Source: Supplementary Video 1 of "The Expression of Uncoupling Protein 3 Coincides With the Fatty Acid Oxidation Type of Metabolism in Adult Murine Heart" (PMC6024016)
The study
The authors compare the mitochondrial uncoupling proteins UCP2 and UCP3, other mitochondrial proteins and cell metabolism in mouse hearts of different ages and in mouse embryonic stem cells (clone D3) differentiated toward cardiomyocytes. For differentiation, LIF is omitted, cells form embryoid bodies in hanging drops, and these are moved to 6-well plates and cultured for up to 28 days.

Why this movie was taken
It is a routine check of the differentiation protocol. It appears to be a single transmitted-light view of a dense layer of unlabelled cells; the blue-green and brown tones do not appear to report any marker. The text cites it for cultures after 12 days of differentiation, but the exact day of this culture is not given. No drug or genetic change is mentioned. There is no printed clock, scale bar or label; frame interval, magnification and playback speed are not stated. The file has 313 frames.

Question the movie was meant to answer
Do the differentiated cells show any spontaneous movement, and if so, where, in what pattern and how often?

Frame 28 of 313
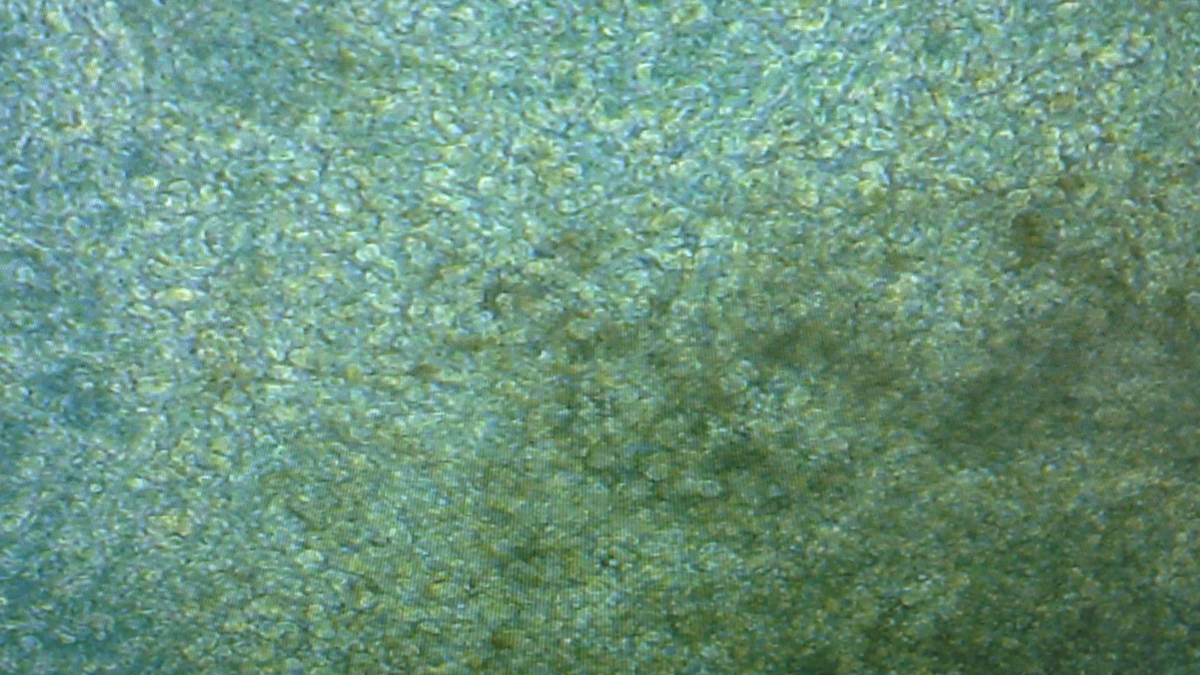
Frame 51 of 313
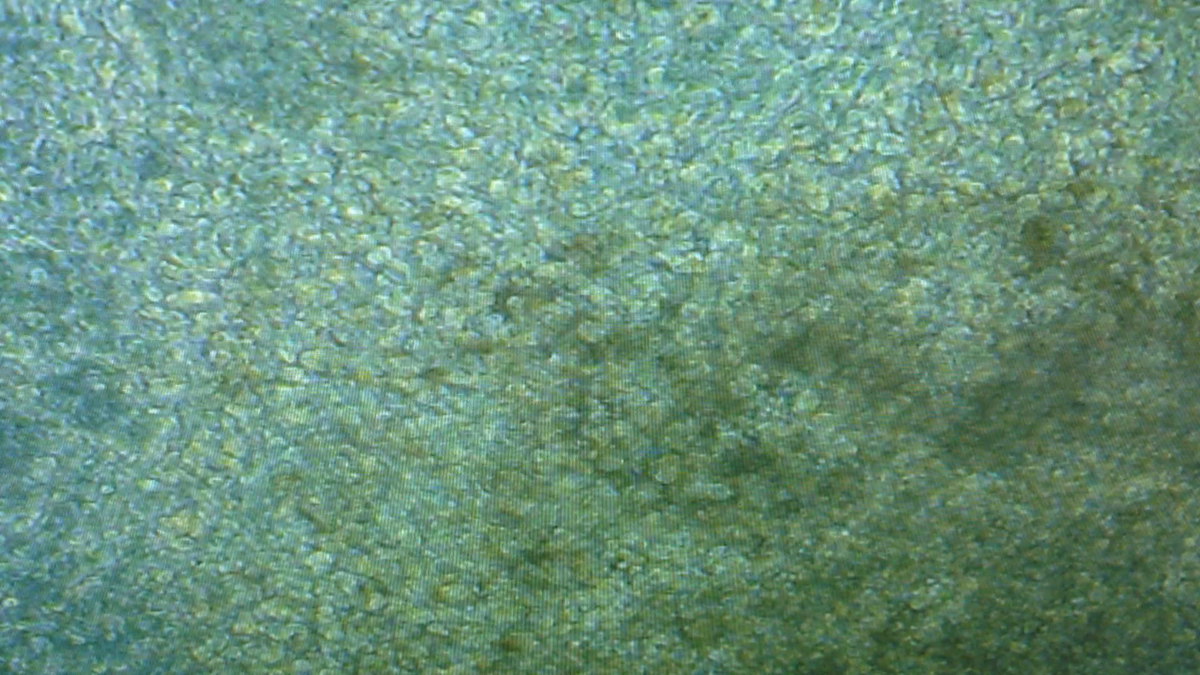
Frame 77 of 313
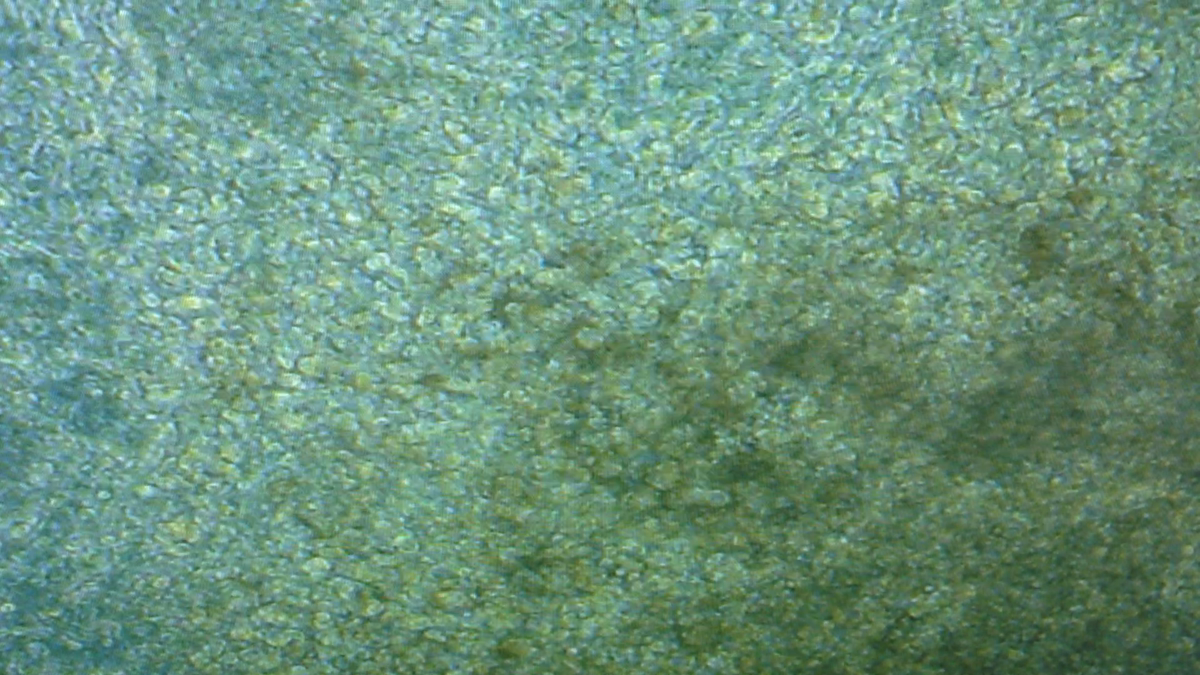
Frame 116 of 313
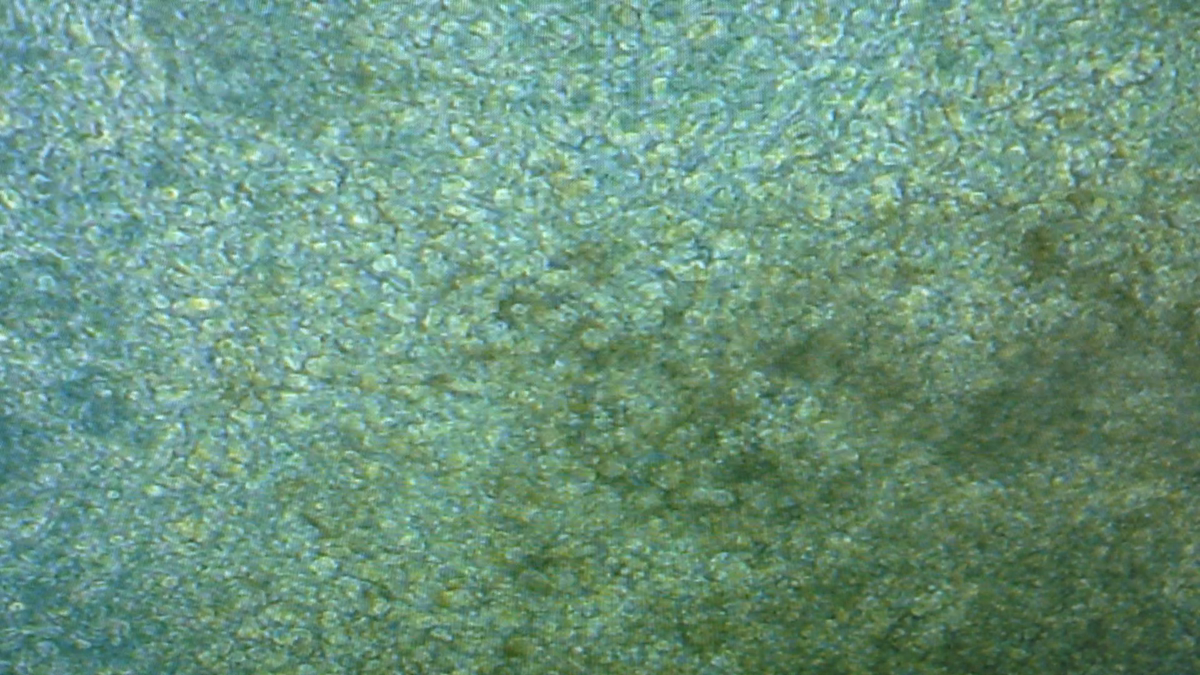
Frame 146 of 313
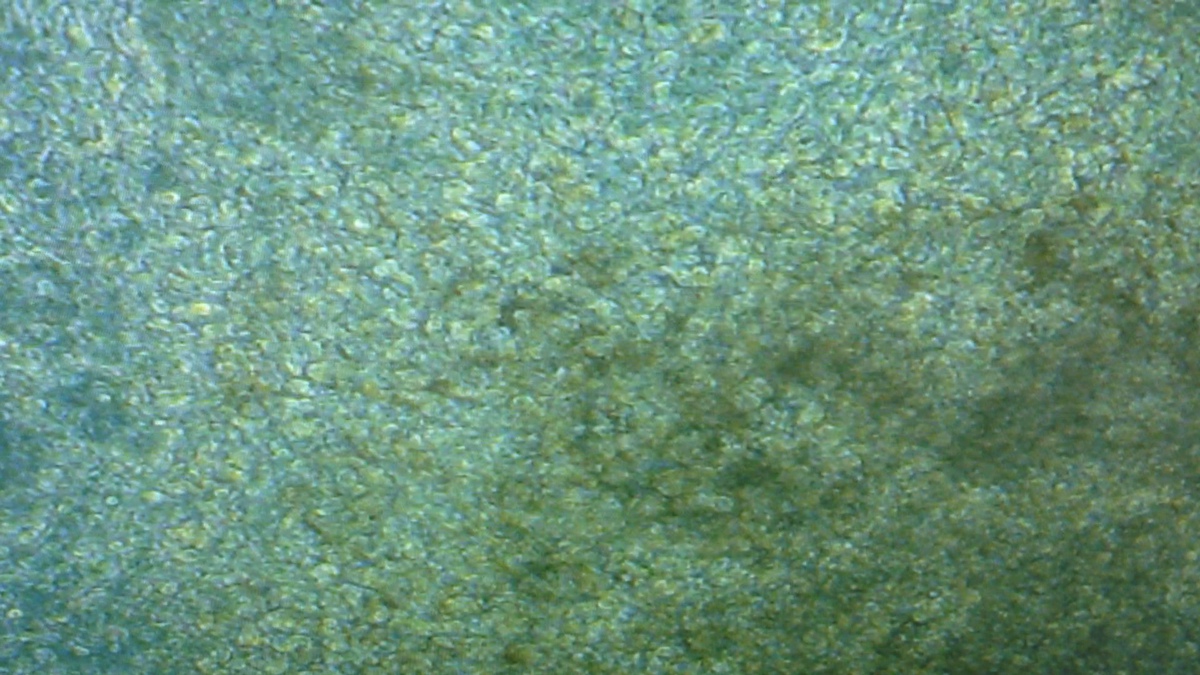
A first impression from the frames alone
Each beat follows a fixed two-step path: toward the sheet's upper edge, then toward the dense centre. Seen: in the six beats where both steps are caught (12-15, 35-39, 59-63, 166-170, 227-231, 264-267), the sheet goes first toward its upper edge and then toward the dense centre. The beat at 287-291 fits the same order, and the reverse was never seen. Single-step beats show one direction or both combined. Inference: one contractile focus pulling on elastic tissue should move cells out and back along nearly one line. An ordered change of direction suggests two groups shortening with a delay, or one group recruiting attachments in sequence. The background does not mention this. The caveat is that the picture refreshes only every 2.6 frames or so and may mix moments within a frame.

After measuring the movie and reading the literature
One side of the sheet contracts before another
In the 10 of 27 beats of one stem-cell-derived heart-cell sheet where the recording caught both stages, an upper-left area shortened first while the lower-centre area was stretched, and the lower-centre area then shortened, so cells between them were pulled one way and then the other; the reverse order was never seen.

The cause of what follows is untested: the movie has no calcium or voltage signal, clock, scale, perturbation or second culture. The motion itself can be measured.

The first reader saw cells in the thin sheet move toward its upper edge and then toward the dense centre. The movie appears to be filmed off a monitor, drifts about 40 px and changes picture about every 2.6 frames, yet its texture tracks well. The sheet beats 27 times, 12.0 frames apart.

All six named beats go up-left and then right, for example 121 deg in frame 12 and -10 deg in frame 15. Three more turn the same way: 9 of 27 beats turn clearly, all clockwise. The seventh case, at frame 287, barely turns. The other beats were mostly caught in one position, and their directions fill the angles between. So the 'two steps' look like samples of one continuous turn. The folded paths are open loops, as the reader predicted.

Strain maps explain the loop. An upper-left area shortens first, by up to 3.9%, while the lower-centre area is stretched, by up to 2.0%. Then the first recovers and the second shortens by up to 3.7%. Both stages were caught in 10 of 27 beats, always in this order; equal thresholds and a second drift correction give 7-11, with none reversed. The pooled lag is 1.18 frames (0.71-1.61).

Row-by-row readout was the main technical worry. It gives no delay within a row, but shortening comes later rightward in all five rows of blocks, by 1.2-1.7 frames. In each turning beat 35-58 of 242 patches reverse direction, which a fixed time offset cannot produce.

Some results went the other way. A first per-beat lag test found none. The dense-centre edge was not stretched on average. An upper-right area followed the first with one drift correction but not the other, so it is left out.

Conduction of excitation from the upper left is the likely cause, by inference. Equal onset with a weaker second area, or triggering by stretch, remain possible.

The source paper uses the movie only to report beating at 1-2 Hz; none of its five figures or its supplement shows motion. Ordered contraction and suggested passive stretch are known in human iPS sheets (PMC7511828), and propagation between origins in cardiomyocyte tissue (PMC6895104). This is an ordinary case, well measured in one culture.

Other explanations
1. Camera shake or drift correction (0.02): A-then-B order and lag survive two corrections. C's order does not. 
2. Row-scan timing of camera or monitor as sole cause (0.01): it gives no delay within a row. Measured: delay rises rightward in all five rows of blocks, by 1.2-1.7 frames across each. A fixed time offset also cannot reverse one point's direction. A contribution to the vertical part of the lag is not excluded. 
3. Repeated or mixed pictures (0.02): mixing blurs the path but does not create a direction absent from both pictures; both endpoint fields are held for two frames (12-13, 14-15). 
4. Simultaneous activation, B weaker or longer-lasting, as cause of the lag (0.10): B is stretched early (mean +0.99%), but B could start at the same time and be overpowered at first. Untested. 
5. Stretch of B by A triggers or delays B's shortening (0.10): consistent with the order, untested. 
6. One focus plus viscoelastic tissue (0.04): the shortening area itself moves. 
7. One group recruiting attachments in sequence (0.03): does not predict early stretch of B.

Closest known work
PMC7511828 (opened, passages read) is nearest: human iPS cardiomyocyte sheets, motion vectors plus field potentials. Excitation crosses the sheet one way, contraction starts at multiple sites, relaxation spreads from the centre, motion direction depends on pacing site, and passive stretch of the centre is suggested. Same: ordered contraction and likely local stretch. Different: human cells, electrical data; no loop at single points in the passages read.
PMC6895104 (opened, passages read): image correlation of beating cardiomyocyte tissue; tensile and compressive strain, several contraction origins with time order and propagation. Different: no rotating cell path in the passages read.
PMC4452796 (opened, passages read): neonatal rat monolayers, calcium maps of propagation and re-entry, not motion paths.
Searches in checks gave no closer case. Left as new: only the loop-shaped cell path and measured early stretch in one mouse embryonic stem cell culture.

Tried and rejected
Whole-frame difference was dominated by shake and screen pattern. The screen stripes were considered as a camera-motion reference, but their Fourier peak is broad. Signed loop area per beat is weak evidence: 22 of 27 negative, many near zero. The first per-beat lag test (B-A median -0.12 frame, p=0.21; C-A p=0.24) failed to show a lag, and its script stopped with an error; one-picture beats carry little timing, so it was replaced by pooled centroids with beat-wise bootstrap. The replacement was chosen after seeing that failure. The first two-stage count used unequal thresholds and was repeated with equal ones. Upper-right area C as a same-row control was dropped: its order vanishes with affine correction; the block map replaced it, but was run with one drift correction only. Per-beat phase refinement (held-out R2 0.48 to 0.56, random-phase null 0.15) was not used for lags.

